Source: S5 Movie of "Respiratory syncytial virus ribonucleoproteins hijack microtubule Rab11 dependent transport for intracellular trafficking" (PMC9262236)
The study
The authors made a recombinant RSV that expresses a GFP-tagged nucleoprotein (GFP-N) alongside the normal N, so that viral ribonucleoproteins (vRNPs) can be filmed in living infected cells, and they test what their movement depends on.

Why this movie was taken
It is one of the drug tests on the cytoskeleton. A549 cells (human lung epithelial line) infected with RSV-GFP-N for 18 h were filmed, treated with cytochalasin D (CytoD, 2 µM, 15 min), which impairs actin polymerization, and filmed again. Green is GFP-N; the paper reports it in cytoplasmic inclusion bodies (viral factories), in small cytoplasmic dots taken to be vRNPs, and in viral filaments. Top panel: before CytoD; bottom: after CytoD (the caption says left and right, but the frames are stacked). The authors imaged the same cells before and after drug. Confocal, maximum projection of 3 planes, one image every 0.53 s; the printed clock runs 0 to 131.97 s, although the caption says 3 min per recording. Scale bar 5 µm.

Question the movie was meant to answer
How do the GFP-N spots behave before and after treatment with the actin drug, and is there any difference?

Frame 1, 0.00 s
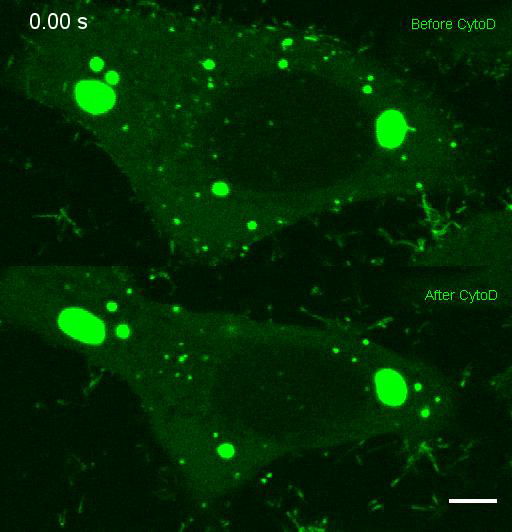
This A549 cell has been turned over to making RSV. N coats the viral genome RNA, and with the polymerase proteins it forms the vRNP. N and P also condense into liquid-like inclusion bodies where viral RNA is made, as known from other work. New vRNPs must then travel from these factories to the plasma membrane, where virions assemble as filaments. A vRNP is too large to diffuse far through crowded cytoplasm, so it probably needs motors, on either microtubules or actin. CytoD caps actin filament ends and blocks their growth. Actin-driven runs should therefore falter after the drug, whereas microtubule-driven runs should persist.

At 18 h the infection is well advanced in both recordings. GFP-N fills two large, smooth inclusion bodies at opposite ends of the nucleus, which excludes most of the GFP-N, and several smaller round ones lie nearby. Dim dots, the putative vRNPs, are scattered through the cytoplasm, and viral filaments cluster along and beyond the cell edges. One large body before drug carries a short spur, perhaps a vRNP leaving, arriving or just overlapping it.

After CytoD the cell keeps both large factories, dots and filaments, though its outline is somewhat narrower. A single frame cannot show whether the dots are moving.

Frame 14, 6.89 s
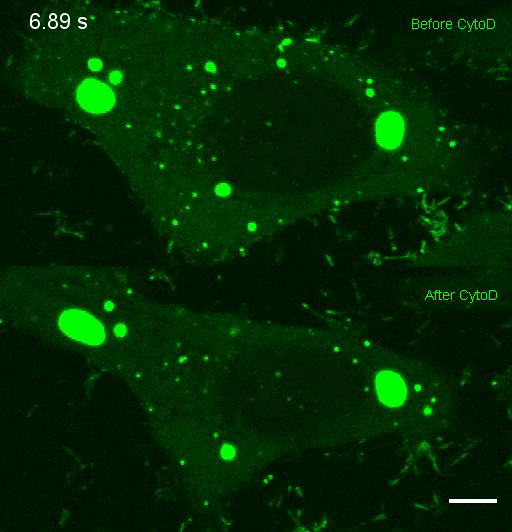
A piece of N-rich material leaves a factory before the drug and is then carried off. The spur on the large inclusion body lengthens within about 1 s into a thread of nearly 2 µm pointing away from the nucleus, shortens again, and pinches off by about 2 s as a dot 0.7 µm from the margin. The dot then covers about 1.4 µm in 1 s and ends some 3.4 µm from the body. This favours the earlier "leaving" reading over chance overlap. Stretching a liquid condensate into a thread and then moving the piece away suggests a pulling force, probably a motor, with surface tension snapping the thread, though the track is not identified here.

Elsewhere in the untreated cell, dots beside the nucleus rearrange, while the factories barely shift. After CytoD, many dots, including a cluster beside the nucleus, hold nearly the same places. One near the upper edge creeps about half a micrometre while dimming gradually, so it probably sinks out of focus, and one appears over the nucleus. Filaments sway in both recordings, probably thermally around their attachments. Seven seconds is too short to call a drug effect.

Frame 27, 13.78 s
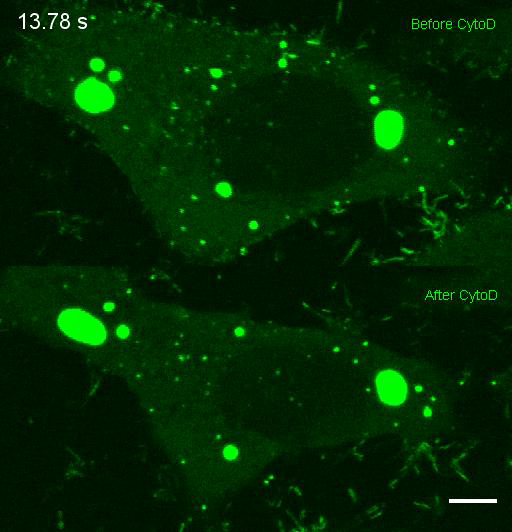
Before the drug, the cell carries a small N-containing dot on a long directed run. A faint dot emerges beside the small inclusion bodies near one factory at about 8.5 s and follows a smooth arc for roughly 6.5 µm along the upper side of the cell, reaching the inclusion body above the nucleus by 14 s. An average of about 1.2 µm/s with a steady heading fits a motor on a track. Larger bodies move too. Of the pair beside the nucleus, the bigger one jumps about 1.1 µm in 1 s to reach the neighbouring factory and springs partly back, while its partner shifts only about 0.5 µm, so they are pulled separately. The small inclusion body above the nucleus moves about 0.8 µm and lengthens. The large factories barely move, so this is not whole-cell drift.

After CytoD, most trackable dots stay within about 0.2 µm of their starting places, as if confined. One body near the upper edge, present but dim from the start, brightens as it comes into focus and shifts 0.6-0.9 µm.

A difference in mobility is beginning to show, but actin loss is only one explanation, because many dots also pause without drug.

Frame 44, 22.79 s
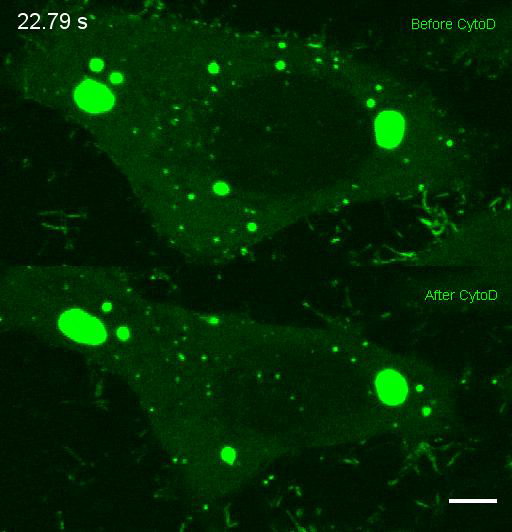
Fast directed transport occurs in both recordings, so it does not need normal actin polymerization. After CytoD, a small dot that had rested against the lower inclusion body sets off at about 17.5 s and travels nearly 8 µm across the nuclear region within about 5 s, at up to about 3 µm/s. A larger N-containing body near the cell's upper edge also travels about 3 µm toward the large factory at the far end of the cell: it advances about 1 µm while dimming, nearly stalls for a few seconds, then brightens and moves on at 0.3-0.4 µm/s, becoming elongated along its path. Long, steadily headed runs at these speeds suggest motors, probably on microtubules, and the stretching fits pulling on a liquid body. Confinement after the drug is therefore not general, although many other dots, including those over the nucleus, still hold their places.

Before the drug, a dot runs about 6 µm along the lower side of the cell in 2 s, passing a lower inclusion body. The pair beside the nucleus separates further, from about 1.4 to 1.8 µm. The large factories stay put in both recordings.

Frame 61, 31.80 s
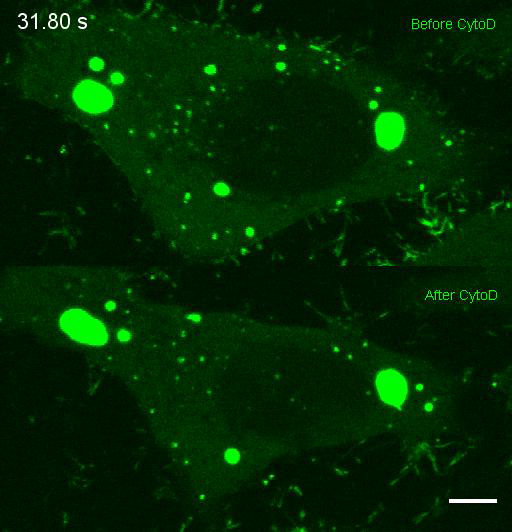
The virus factories still deform under CytoD, and a small dot keeps running. In the last 2 s or so, the rounder of the two large inclusion bodies in the treated cell grows a pointed spur at its margin, much like the one that preceded the thread before drug. If something is pulling N-rich material out, growing actin filaments are probably not needed, though a dot merging or overlapping could look the same. A smaller treated inclusion body becomes more pointed until about 26 s, then rounds up, as surface tension would do to a liquid droplet.

The dot that crossed the nuclear region turns and continues for another 3 µm toward the upper edge before disappearing at about 26.5 s, probably out of focus. The elongated body at the treated cell's upper edge moves another 2 µm toward the more oval large factory, mostly in the first 3-5 s, then slows. Several other dots hold their places.

Before drug, dots between the nucleus and a large factory rearrange extensively, and in the last 1 s a body near the cell edge runs about 2 µm toward that factory. Small-dot mobility still looks greater there, but a few mobile bodies per recording cannot establish a drug effect.

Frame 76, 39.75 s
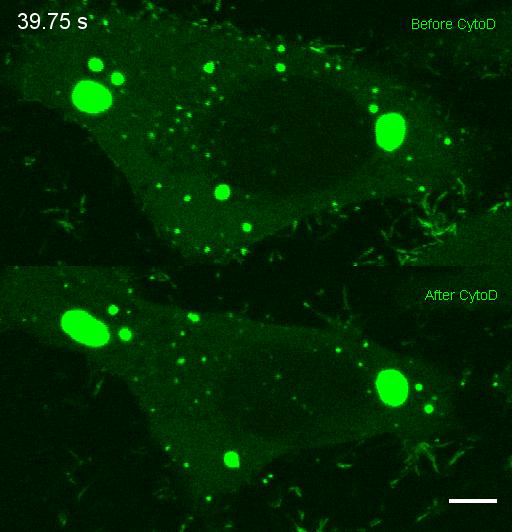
A small virus factory in the CytoD-treated cell probably sheds N-rich material. From about 33 s a faint strand extends from the inclusion body near the lower edge, pointing away from it. It brightens and lengthens, still joined by a dim neck, until about 37 s. The link then disappears, and by 38 s the piece has joined a resting dot about 4 µm from the inclusion body. Stretching, breaking and onward travel resemble the release before drug, so they probably do not need growing actin, though a dot arriving from another focal plane could mimic the start. The rounder large factory, by contrast, pulls its spur back within about 1 s without visible release, as surface tension would do, so my earlier word "bud" was too strong.

The elongated body near that cell's upper edge has nearly stopped. Most trackable small dots stay within about 0.3 µm, but one of two dots near the upper edge moves about 1.4 µm toward the rounder factory, mostly within 2.5 s.

Before the drug, a dot creeps about 1.5 µm toward the lower cell edge at only 0.2 µm/s, as slow transport or cytoplasmic flow would allow, and an oval inclusion body rounds up. Small dots still look more mobile before the drug.

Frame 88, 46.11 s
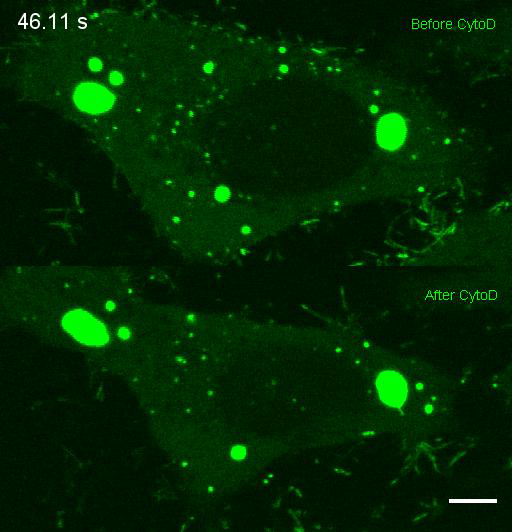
The CytoD-treated cell still moves small N-containing dots fast and generates force on its inclusion bodies. From about 42 s a small dot leaves the nuclear region and runs along the lower edge for more than 4 µm in 3 s, accelerating to over 2 µm/s and smearing into a streak. It heads for a dot resting at that edge, and at 46 s a brighter elongated particle lies there, probably the arriving cargo together with the resting dot rather than a viral filament. The inclusion body near the lower edge jumps about 0.9 µm toward the nucleus within 1.6 s and then stops. Its old point rounds up and a new one forms on the leading side, which favours a pull from the front. Most neighbouring dots do not follow, so whole-cell drift is unlikely. In the last 1-2 s the rounder large factory extends a thin tail from its lower margin.

Before the drug, the inclusion body below the nucleus grows a spur at about 42.5 s, and by 43.5 s a dot sits nearly 1 µm off its smooth margin, probably pulled free. Spur formation and runs therefore occur in both recordings, although many small dots after CytoD stay nearly in place.

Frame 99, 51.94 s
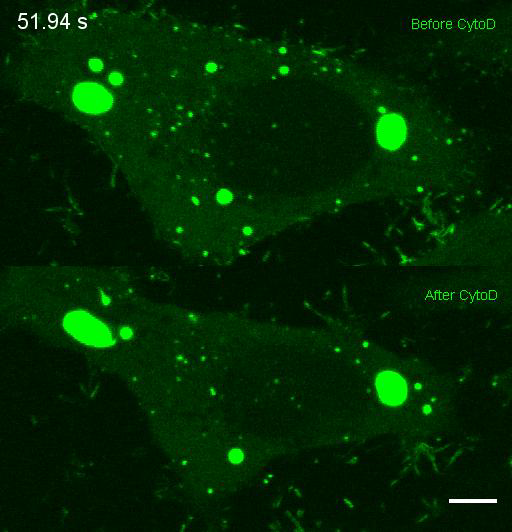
A virus factory in the CytoD-treated cell probably releases N-rich material. The tail on the rounder large factory stretches to about 1.5 µm by 47 s, then its bright link to the margin fades. By 48-49 s a short rod lies about half a micrometre clear of the smooth factory, and it fades out by 50 s, most likely leaving focus. Pulling off a strand therefore probably does not need growing actin.

The small inclusion body beside the oval factory moves about 0.9 µm and grows a point, ending as a teardrop with a tail of roughly 1 µm. The tail leads the movement, so force probably acts at the front, as a motor would apply it. The oval factory also sharpens toward its other neighbour. The particle near the lower edge runs back about 2 µm along the edge in 1 s and stops as a compact dot. Reversal at this speed fits opposing microtubule motors and argues against an attached filament.

Before the drug, the dot that left the inclusion body below the nucleus meets its neighbour at about 47.5 s and only one dot remains, so they probably fuse. Lower dots shift about 0.8-1.1 µm, and one N-containing body comes to touch a large factory. Many treated dots stay nearly still.

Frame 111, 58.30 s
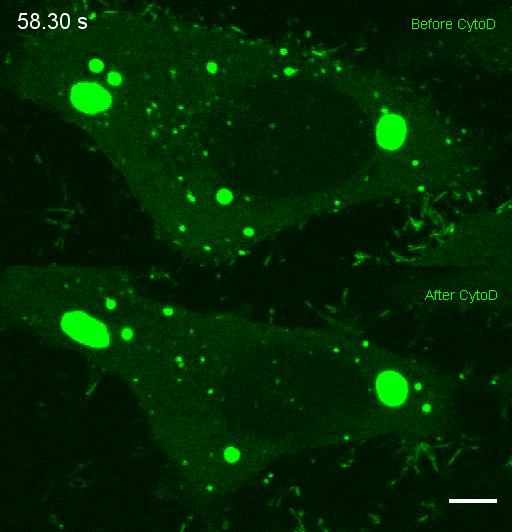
Motor-like runs occur in both recordings, and after CytoD they go both ways along one route. A body near the treated cell's upper edge stays dim for 2 s, then brightens and covers about 2.5 µm toward the oval factory in 3 s, peaking near 1 µm/s, before slipping back slightly. At the same time a small dot comes from beside that factory, passes the body and continues the opposite way, covering about 8 µm in less than 4 s, at about 2 µm/s. It is hidden during the crossing, so the link is probable rather than certain. Growing actin is therefore probably not required, and small dots as well as large bodies can be carried.

The teardrop moves about 0.65 µm away from its tail, which now trails, so a tether or failed pull fits and my motor-at-the-front reading weakens. By 57-58 s the tip stands apart as a separate dot, suggesting that the tail has snapped. The oval factory's point retracts without visible release.

Before the drug, an N-containing body below the nucleus shuttles. It moves about 2 µm toward the lower cell edge in 2 s, backs up almost 1 µm, holds for about 2 s, then jumps nearly 2 µm back within 1 s, as opposing motors could do. Its net shift is under 1 µm, so start-to-end comparisons underestimate mobility. Many treated dots beside the nucleus still stay put.

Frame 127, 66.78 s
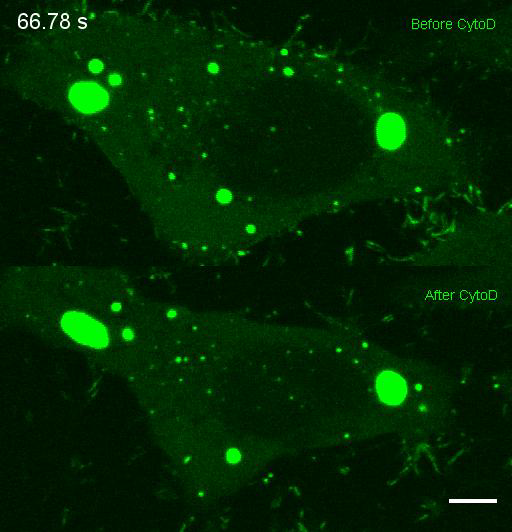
Before CytoD, motors probably carry N-rich bodies on separate tracks, and one body is delivered to a factory. The body that shuttled below the nucleus continues on its last heading, away from the lower edge, covering about 2.5 µm in the first 1.6 s. It meets a smaller dot and moves on nearly 1 µm as one object, so they probably fuse, before slipping back about 0.6 µm. A second body drifts about 1 µm toward the nearby inclusion body, then turns and follows a path of nearly 3 µm to the lower cell edge, where it stays, as expected for delivery to the plasma membrane. A third runs about 1.7 µm to the margin of a large factory within about 1 s, becomes a bump there at 62 s, and is gone half a second later, as expected if a liquid factory absorbs it, although loss of focus is possible.

After CytoD, a small dot reaches the body beside the rounder factory, overlaps it, and emerges on the far side at about 65 s. It then runs nearly 3 µm toward the tapered end of the cell in 2 s. The edge bodies only creep, and dots beside the nucleus mostly stay put. The teardrop's separate tip disappears as its body rounds up, perhaps drawn back in. Runs of similar speed therefore occur in both recordings.

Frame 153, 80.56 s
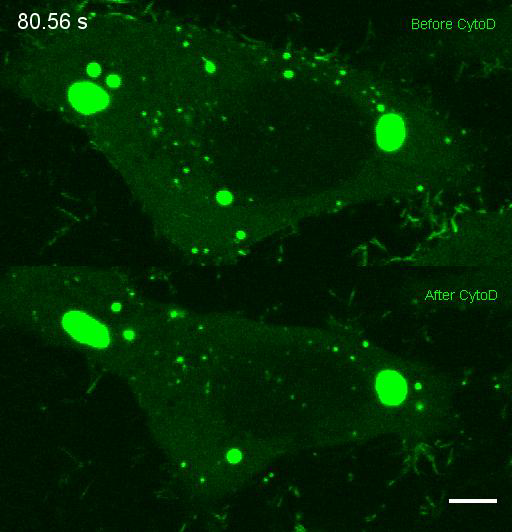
Before the drug, N-rich material again leaves a large factory. A spur appears on the rounder one at about 76 s, stretches into a thread within half a second, and by 77.4 s the margin is smooth and a dim dot lies over 2 µm away, fading 1 s later. This repeats the pull-and-snap sequence seen at the start. Transport is also fast: between 76 and 80 s one dot passes the other factory and covers nearly 8 µm at about 2 µm/s, joining the dots beside the nucleus. The inclusion body above the nucleus stays round until about 75 s, then becomes pointed and grows a tail roughly 1 µm long. The body beside the lower inclusion body hardly moves for 4 s, runs about 2 µm toward the nucleus by 74 s, then slips back about 0.4 µm. A dot at the lower edge slides about 1 µm along it, so arrival there did not mean firm anchoring.

After CytoD, the factories and most dots beside the nucleus hold within a few tenths of a micrometre. Yet one small dot runs about 4 µm along the upper edge in less than 3 s, at about 1.6 µm/s, and stops beside the body there. The drug has left fast runs possible while most dots stay quiet.

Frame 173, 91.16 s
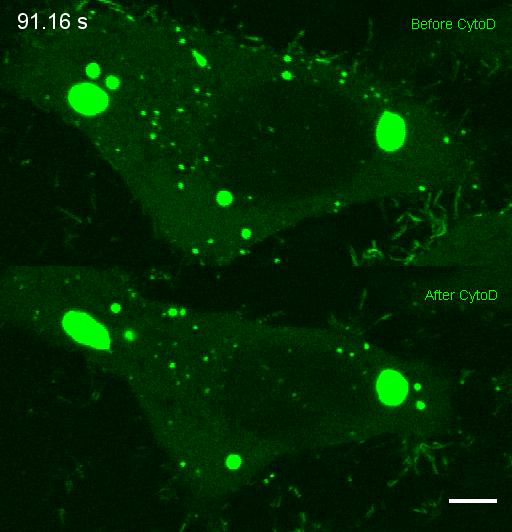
Before the drug, a virus factory probably absorbs a smaller N-rich droplet. The dot beside the large factory near the nucleus touches it by about 86 s, becomes a bump on its margin, and is only a blunt point at the end. This fits liquid coalescence slower than the earlier uptake, although overlap in projection remains possible.

The tailed inclusion body above the nucleus shifts about 1.3 µm in the direction of its tail. The tail shortens and thickens by about 84 s without visible release, and the body stays elongated, which favours a pull from the front. Nearby, a single body runs and reverses: it covers about 5 µm away from the nucleus between 82 and 85 s, blurring into a streak at over 2 µm/s, then backs up about 2 µm over the next 2 s. Opposing motors on one track would explain this.

After CytoD, a dim dot probably runs about 3 µm away from the lower inclusion body between 83 and 85 s, at near 2 µm/s. The oval factory sharpens again in the last 1-2 s, and the lower inclusion body drifts about 0.6 µm toward the cell edge. Many dots barely move. Force on N-rich bodies and occasional fast runs thus persist.

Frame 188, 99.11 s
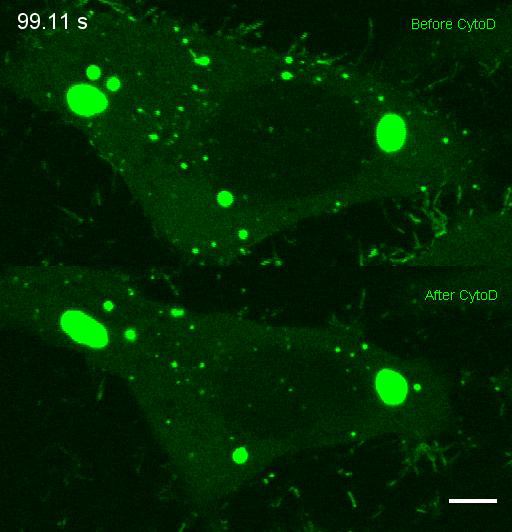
The CytoD-treated cell releases N-rich material from a factory and carries it toward the cell edge. The oval factory's point becomes a short thread at about 91.7 s. Half a second later the margin is smooth and a detached streak lies beyond it. By 93 s the piece has travelled about 3 µm and lies beside a dot that was already at the cell edge, and within 2 s the two are one object, probably by fusion. The flight is at roughly 2-3 µm/s, so pull, snap and motor-like transport happen in sequence as before the drug.

Nearby, two bodies at the upper edge converge into one elongated object, perhaps fusing, and the lower inclusion body jumps about 0.9 µm toward the nucleus, mostly after 96 s. A body beside the rounder factory dims and vanishes within about 1 s while shifting about 0.5 µm toward that factory, so it either left focus or was absorbed.

Before the drug, the factory that took up a droplet becomes a smooth oval, supporting coalescence. The tailed inclusion body now edges away from its tail while the tip stays nearly put, so a tether competes with my front-pull reading. Many treated small dots still barely move, so any CytoD effect remains partial.

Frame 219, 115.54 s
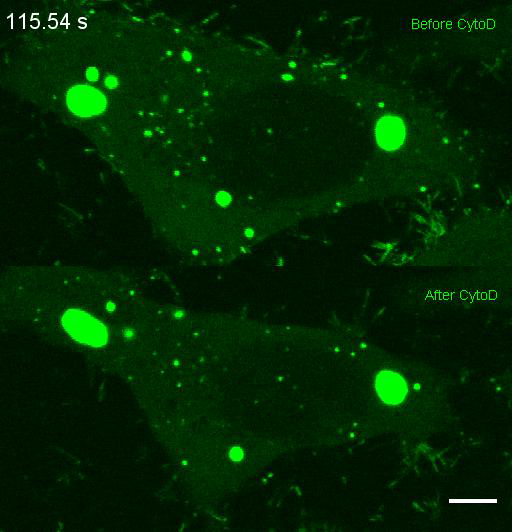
Before CytoD, the tailed inclusion body above the nucleus is drawn into its own tail. It jumps about 1.2 µm toward the tail tip between about 102 and 104 s, rounds up, then creeps only slowly. Because the body ends near where the tip had been, I now favour a held tip with surface tension reeling the droplet in, although a motor pull remains possible. The factory that took up a droplet relaxes further toward round. Dots between the nucleus and the other factory keep rearranging, and one below them creeps about 1 µm at only 0.1-0.2 µm/s.

After CytoD, a small dot that had been still beside the nucleus for several seconds suddenly runs about 4 µm to the lower edge between 111 and 113 s, at around 2.5 µm/s, and stops next to two others. Rest followed by an abrupt run suggests a motor engaging. The two bodies that converged at the upper edge become a single compact object, supporting fusion. A body beside the oval factory fades around 107-110 s and returns almost in place, so focus changes can mimic loss. Most dots beside the nucleus still stay put, so the treated cell mixes many quiet dots with a few fast ones.

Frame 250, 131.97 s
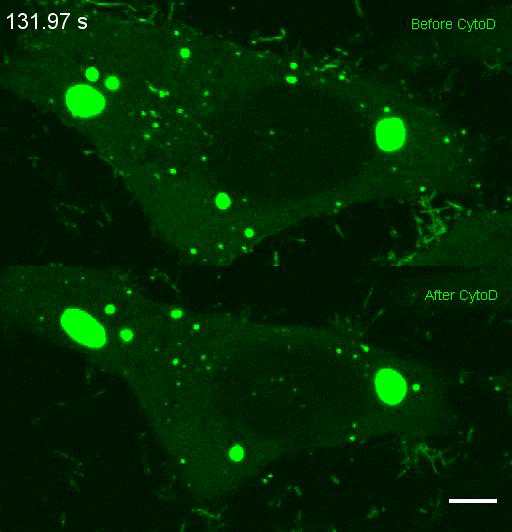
The cell still moves and merges N-containing material after CytoD. Near the upper edge, a treated dot shifts about 1 µm by 124 s, is paired with a second dot near 127 s, and becomes one object several times larger in bright area by 129 s, probably by fusion. A faint dot beside the nucleus travels about 3 µm toward the lower edge between 119 and 123 s. The lower inclusion body shifts about 0.4 µm between roughly 121 and 124 s, then about 0.65 µm back and past its start within 3 s, while a nearby dot stays put, suggesting a brief pull against an elastic tether or opposing motors.

Before the drug, a compact N-rich body between the nucleus and a factory stretches over about 3 s into a rod roughly 2 µm long. At about 130 s a second dot joins its end. Gradual stretching and joining fit a liquid droplet under tension better than vRNPs aligned on a track.

Overall, N-containing spots move in both recordings. Small cytoplasmic dots shift a median of about 0.3 µm in 5 s before and 0.2 µm after CytoD, but the gap is confined to the first half of the recordings (0.36 against 0.17 µm) and nearly closes in the second (0.24 against 0.21 µm). Fast runs persist, so actin polymerization is probably not essential and microtubule transport remains plausible. One cell without a vehicle control cannot establish the modest difference.

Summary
RSV's N protein coats its genome to form vRNPs, which are made in liquid-like inclusion bodies and must reach the plasma membrane. In this A549 cell, the large factories at either end of the nucleus stay nearly in place while smaller N-rich bodies pause, creep and run. Before the drug, factory spurs stretch into threads and leave separate dots (0-7 s and 76-78 s), and small dots run 6-8 µm at about 1-3 µm/s (8-14, 21-23 and 76-80 s). A body shuttles below the nucleus (52-58 s), and factories probably absorb smaller droplets (61-63 s and 86-99 s).

After CytoD, the same behaviours continue. Strands probably leave inclusion bodies (33-38, 46-50 and 91-93 s); in the clearest case the piece travels about 3 µm to the cell edge. Small dots run about 8 µm (17-22 s and 54-58 s) and about 4 µm (42-45, 69-72 and 111-113 s) at roughly 1.5-3 µm/s. Larger bodies run too, and bodies merge near the upper edge (95-129 s). Many small dots beside the nucleus stay put throughout. Motors, probably on microtubules, could explain the runs.

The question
The movie answers largely: GFP-N spots behave in the same ways before and after CytoD, mixing pauses, slow shifts, directed runs and reversals, and factories still deform and probably release material. Normal actin polymerization is therefore probably not essential for this movement. The difference is modest. Small cytoplasmic dots shift a median of about 0.3 µm in 5 s before and 0.2 µm after, and shifts beyond 1 µm make up about 6% and 3%. This gap is clear only in the first half and nearly closes in the second, so it is not a steady block. By the same measure, in the paper's nocodazole recording of another cell, the median falls from 0.25 to 0.11 µm and shifts beyond 1 µm nearly disappear. Earlier RSV work proposed myosin-driven movement on actin (reviewed in PMC5037899), whereas newer work reports movement along microtubules with Rab11a (PMC13456277); the runs here fit the latter. The movie has one cell, no vehicle control, no independent check that actin was disrupted and no microtubule label. It therefore neither excludes a partial actin role nor identifies the track.

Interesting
1. Inclusion bodies grow tails and threads in both conditions, and one body is drawn into its own tail (76-104 s, before drug). Motors or tethers may grip liquid factories, allowing vRNPs to be pulled out. I am confident of the deformation and of some releases, but not of the force or cargo. Faster imaging with labelled microtubules, viral RNA and P, plus motor inhibition, would test this.

2. After CytoD, most small dots are quieter at first, yet a few run as fast and far as before. Actin may stir the background motion of dots that are not engaged with motors, while motor-driven runs go on without it. Confidence is low, because the contrast fades with time and focus differs. Tracking waiting and running states in many cells, with inert particles, vehicle controls and drug washout, would test it.

3. N-rich droplets appear to fuse outside the large factories (59-61 s, before drug; 95-116 s and 124-129 s, after drug), so some dots may be small condensates or vRNP clusters rather than single vRNPs. Fusion is fairly likely, but overlap is possible. Volumetric imaging, intensity measurements and single-molecule RNA FISH would help decide.

